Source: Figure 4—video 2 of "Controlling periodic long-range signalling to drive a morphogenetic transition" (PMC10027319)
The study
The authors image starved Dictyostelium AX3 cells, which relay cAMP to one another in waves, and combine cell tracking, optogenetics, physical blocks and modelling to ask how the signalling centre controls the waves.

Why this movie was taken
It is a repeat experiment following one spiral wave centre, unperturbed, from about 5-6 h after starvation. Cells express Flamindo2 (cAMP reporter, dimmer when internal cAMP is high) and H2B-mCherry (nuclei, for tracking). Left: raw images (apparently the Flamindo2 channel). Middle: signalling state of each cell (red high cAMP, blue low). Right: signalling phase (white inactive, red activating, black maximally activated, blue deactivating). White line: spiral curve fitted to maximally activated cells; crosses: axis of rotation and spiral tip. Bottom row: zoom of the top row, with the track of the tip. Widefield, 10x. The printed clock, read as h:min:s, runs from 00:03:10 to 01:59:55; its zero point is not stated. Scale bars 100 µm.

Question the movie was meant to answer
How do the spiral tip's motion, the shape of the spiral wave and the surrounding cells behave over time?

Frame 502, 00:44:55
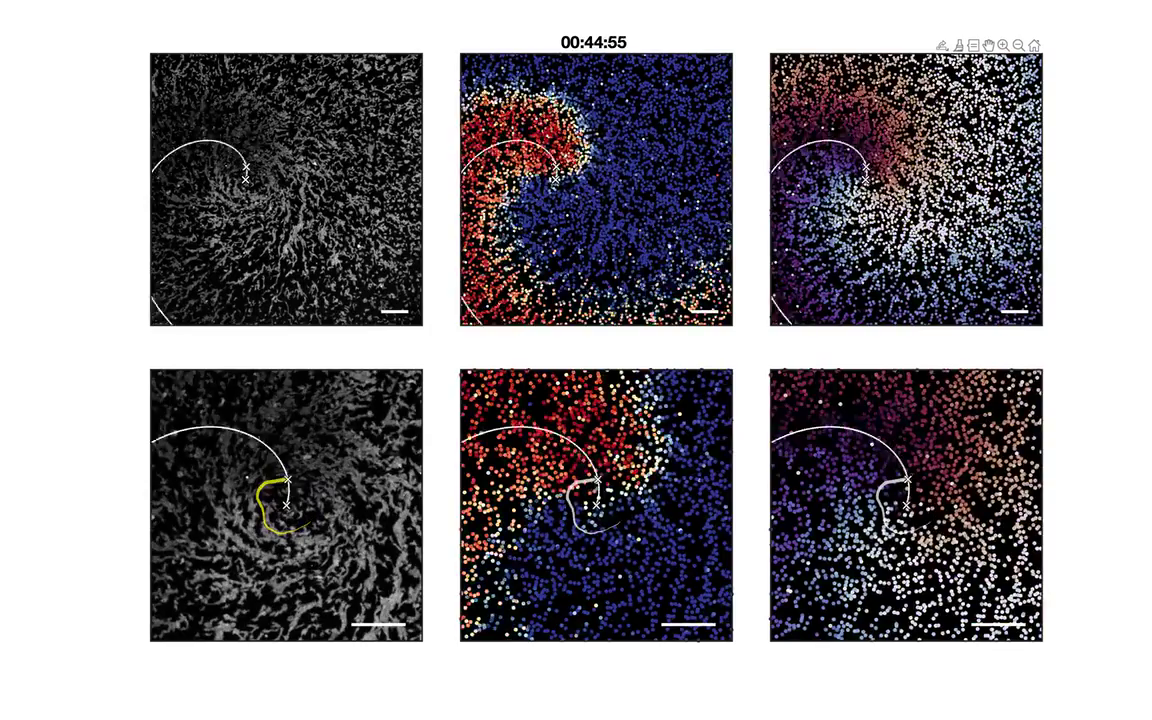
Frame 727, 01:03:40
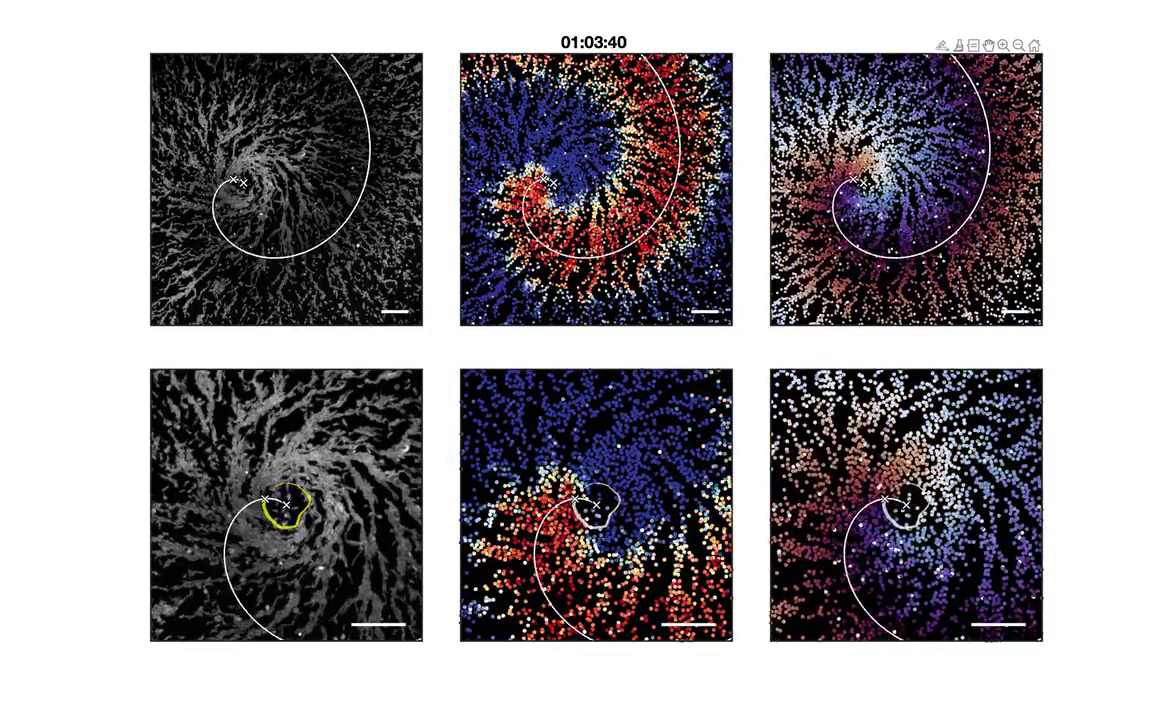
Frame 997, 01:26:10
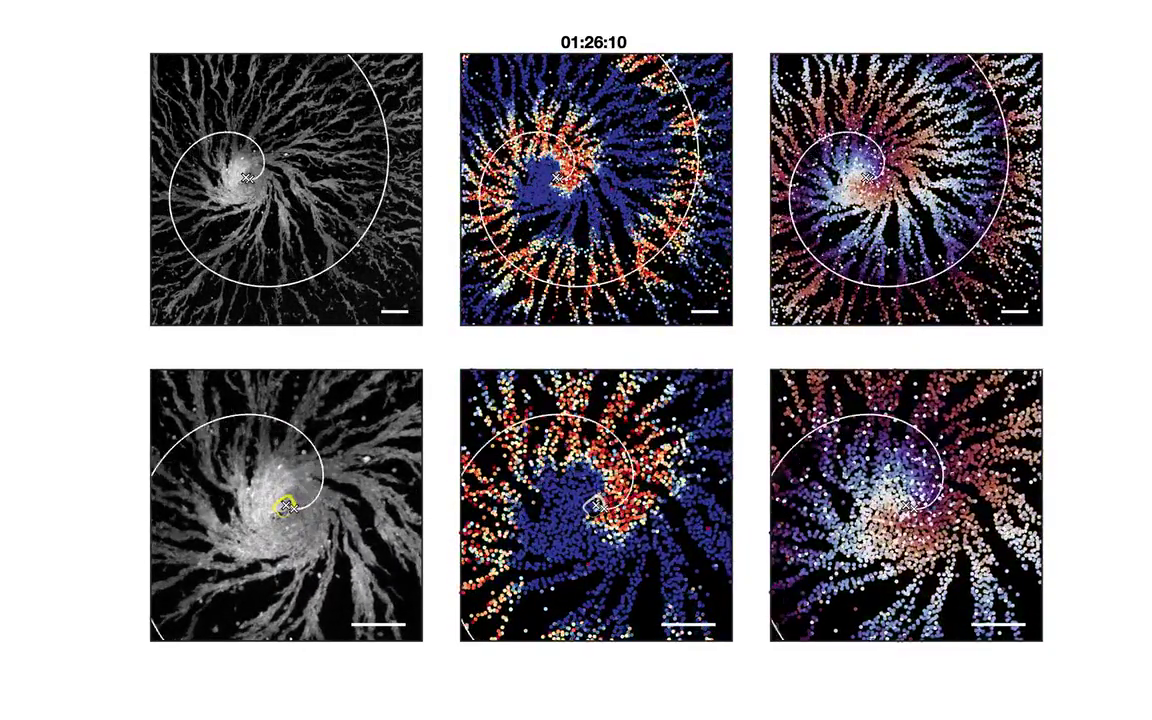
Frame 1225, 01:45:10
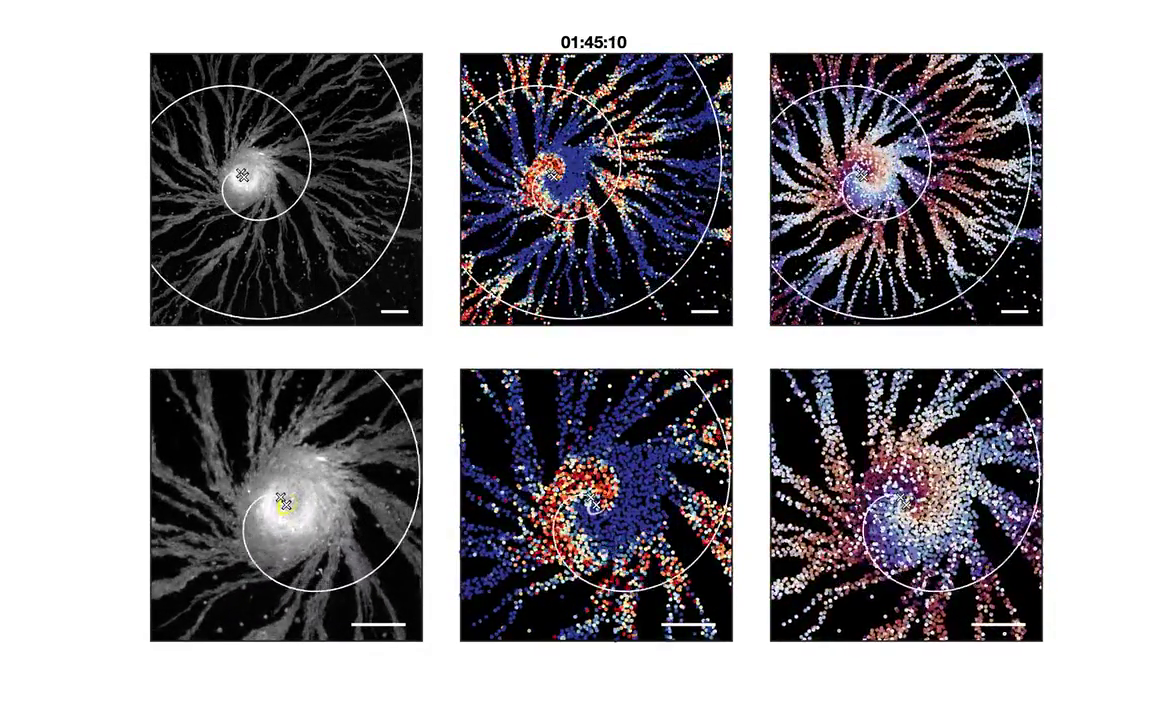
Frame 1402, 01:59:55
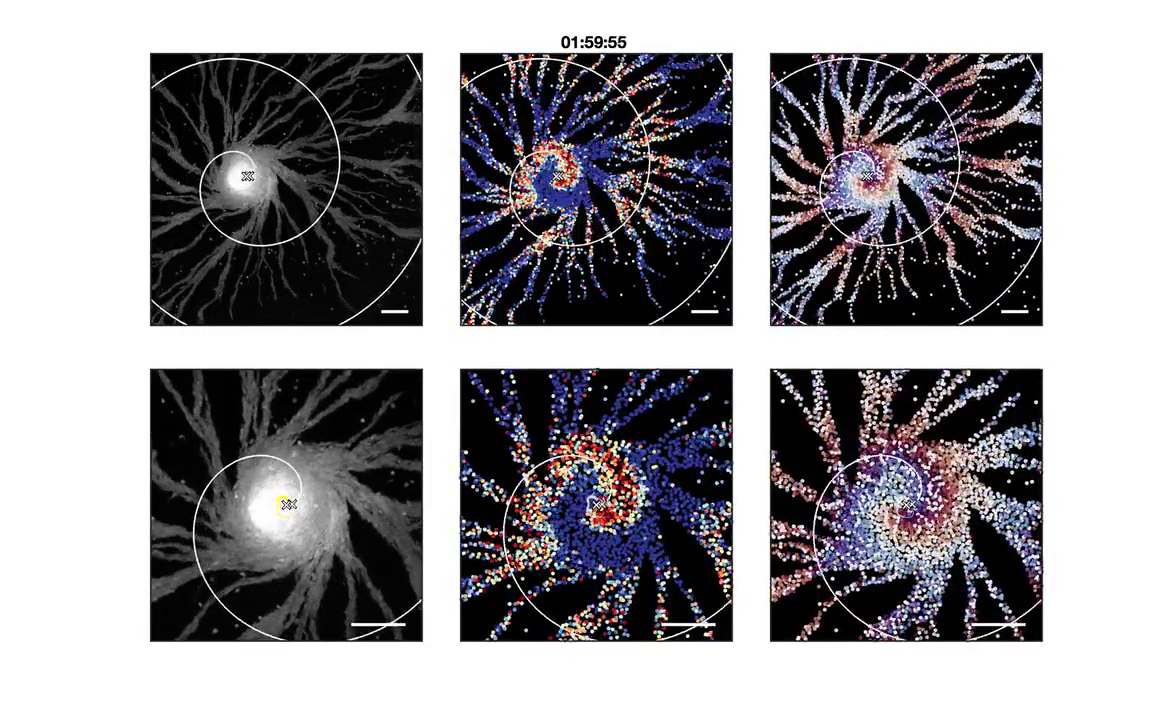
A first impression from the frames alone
The spiral may shrink as a near scaled copy: tip-orbit radius stays about 4-5% of the arm spacing while both fall about threefold. From the frames and my notes, orbit radius and turn spacing are about 52 and 1,200 µm at 00:44:55, 40 and 730 at 01:03:40, 17 and 490 at 01:26:10, and 15 and 360 at the end. The ratios are about 0.043, 0.055, 0.035 and 0.042. Over the same times the tip's own speed (2πr/period) falls from about 74 to 27 µm/min, roughly in step with the outer wave (about 270 to 105 µm/min). My inference is that tip contraction and arm winding are not two processes but one loss of signalling length. Spacing squared over period, which has the units of a diffusivity, falls almost ninefold, yet the period changes only from 4.4 to 3.5 min. In excitable-media theory, lengths scale with the square root of effective diffusivity at a fixed kinetic timescale. A shorter cAMP range (more phosphodiesterase, or relay confined within streams) could therefore tighten the tip without the cells crowding it. Radii of 10-20 µm are imprecise, so the ratio could hide a twofold drift.

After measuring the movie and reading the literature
Signalling spiral shrinks roughly to scale at first
In three of three unperturbed Dictyostelium spirals, the circle traced by the wave tip and the spacing between wave turns shrink roughly in proportion over the first 80 minutes, but the proportion depends on how the tip is located, fails later in two of three, and does not show that the chemical signal's range is falling.

Starving Dictyostelium cells relay cAMP, and here the wave turns as a spiral. The first reader saw the tip's circle and the spacing between turns shrink in proportion, and proposed that the signal's range is shortening.

What counts against this comes first. The proposed cause was not tested: no movie changes cAMP degradation, diffusion or excitability. The proportion is also loose. When I located the tip independently in video 3, the ratio fell by a third within 80 minutes, and spacing measured near the centre gives exponents near 0.8 instead of 1. Turn-to-turn fluctuations in radius and spacing are not reliably linked. After 80 minutes the ratio falls to about 0.025-0.03 in two of three spirals.

What remains is a trend. Measuring spacing from cell phases and not from the drawn curve, and using the authors' tip marks, the ratio averages 0.045, 0.045 and 0.040 in three of three unperturbed spirals over about 80 minutes, varying by 7-11%. In this movie spacing falls from about 2320 to 535 µm over that time.

The fixed-clock explanation fails as stated, because the period shortens in three of three spirals, here from 6.1 to 3.4 minutes. The authors' one free simulation, which varies excitability, also shrinks almost to scale, so a falling range is not required. By the paper's own equations, spacing squared over period is proportional to its activation parameter times diffusion. The paper plots the fall and assigns it to excitability by assuming constant diffusion. Geometry cannot split that product.

In the one block movie opened, the arm kept winding while the tip stayed large, and the ratio rose from 0.046 to 0.085. Contraction to match is therefore not needed for winding. But at matched period the blocked spacing was above all free spirals in five of seven period bins, so an influence of orbit size, or variation between experiments, is not excluded. Crowding also keeps some weight: density rises before one hour, and the paper's constant-excitability agent model contracts its tip at a near-constant period.

A shared property of the cell field is the best explanation, at about 60%; calling it excitability is inference. The nearest known paper that I opened is the source itself. It plots radius and curve parameter for these spirals and argues that contraction is a consequence. What is left as new is only the explicit near-constant ratio for 80 minutes in three spirals. Six searches found no statement of it, but classical theory was largely out of reach.

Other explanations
1. Shorter cAMP range or lower effective diffusivity at fixed kinetics, the reader's mechanism (alone ~3%; as a contributor ~12%). Test needed: change degradation late and measure radius, pitch and period; not available. Against: a diffusion-only change leaves period unchanged, but T falls 6.1 to 3.4 min, 5.5 to 3.6 and 5.3 to 3.5 in 3 of 3 spirals. Not distinguishable from geometry: from the paper's Eqs 2-3, pitch²/T is about (2π/m) times εD, so the reader's 'diffusivity' is the paper's activation parameter times D (inference).

2. Tip contraction drives the arm (~8%). Against: winding continues with the block, 1 of 1, and the paper's argument. For: wider pitch at matched period with the block in 5 of 7 bins.

3. Cell rearrangement or crowding drives both (~17%). For: Fig 6B density rises roughly twofold by 1 h, more gradually before (read by eye), and the paper's agent model with constant excitability contracts the tip at a near-constant period. Against: most period shortening precedes the steep density rise.

4. Measurement artefact in the proportionality (~10% for a clear drift even before 80 min). For: video 3 with the independent tip, and exponents of 0.76-0.80 with near pitch. Against: the drawn curve's fit does not contain the tip radius, and my pitch ignores that curve.

5. Unrelated trends that happen to match (~5%). For: weak detrended correlation. Against: exponents of 0.8-1.15 by the authors' tip in 3 of 3.

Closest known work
PMC10027319 (source; opened) is the nearest. Same: coupled contraction and winding, excitability as explanation, radius as consequence. It cites Siegert and Weijer 1989 (caffeine gives a larger tip circle) and Tyson and Keener 1988 (curvature relation); I opened neither. Left as new: only the explicit near-constant radius/pitch ratio for ~80 min in 3 spirals, and its loss in 1 block movie.
PMC6478855 (opened, passages): period falls during aggregation; no tip-radius-to-pitch measurement in what I read.
PMC2699541, PMC6408547, PMC4938087, PMC11988041: titles and abstract openings only; none mentions this ratio.
Six searches found no statement of it; most classical spiral literature is outside the searchable set.

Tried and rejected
- Cross-mark detection for the whole movie: many false hits near the centre. Used later only with a window around another radius estimate, so not fully independent of it.
- Phase singularity as tip: fails after ~80 min in the dense centre. Before that it agrees on constancy in main and video 1, and disagrees in video 3.
- First phase script returned nothing, probably the time limit; rerun on every second saved frame.
- High-cAMP pulse length as a kinetic clock: mostly 1.4-1.7 min, falling to about 1.2 late in main. Not relied on, because the authors' pulse measure uses a 2-min square pulse.
- Turn-by-turn coupling after detrending: not found.
- My earlier statement that blocked pitch at matched period is within or near the free range: withdrawn, since it is above in 5 of 7 bins.

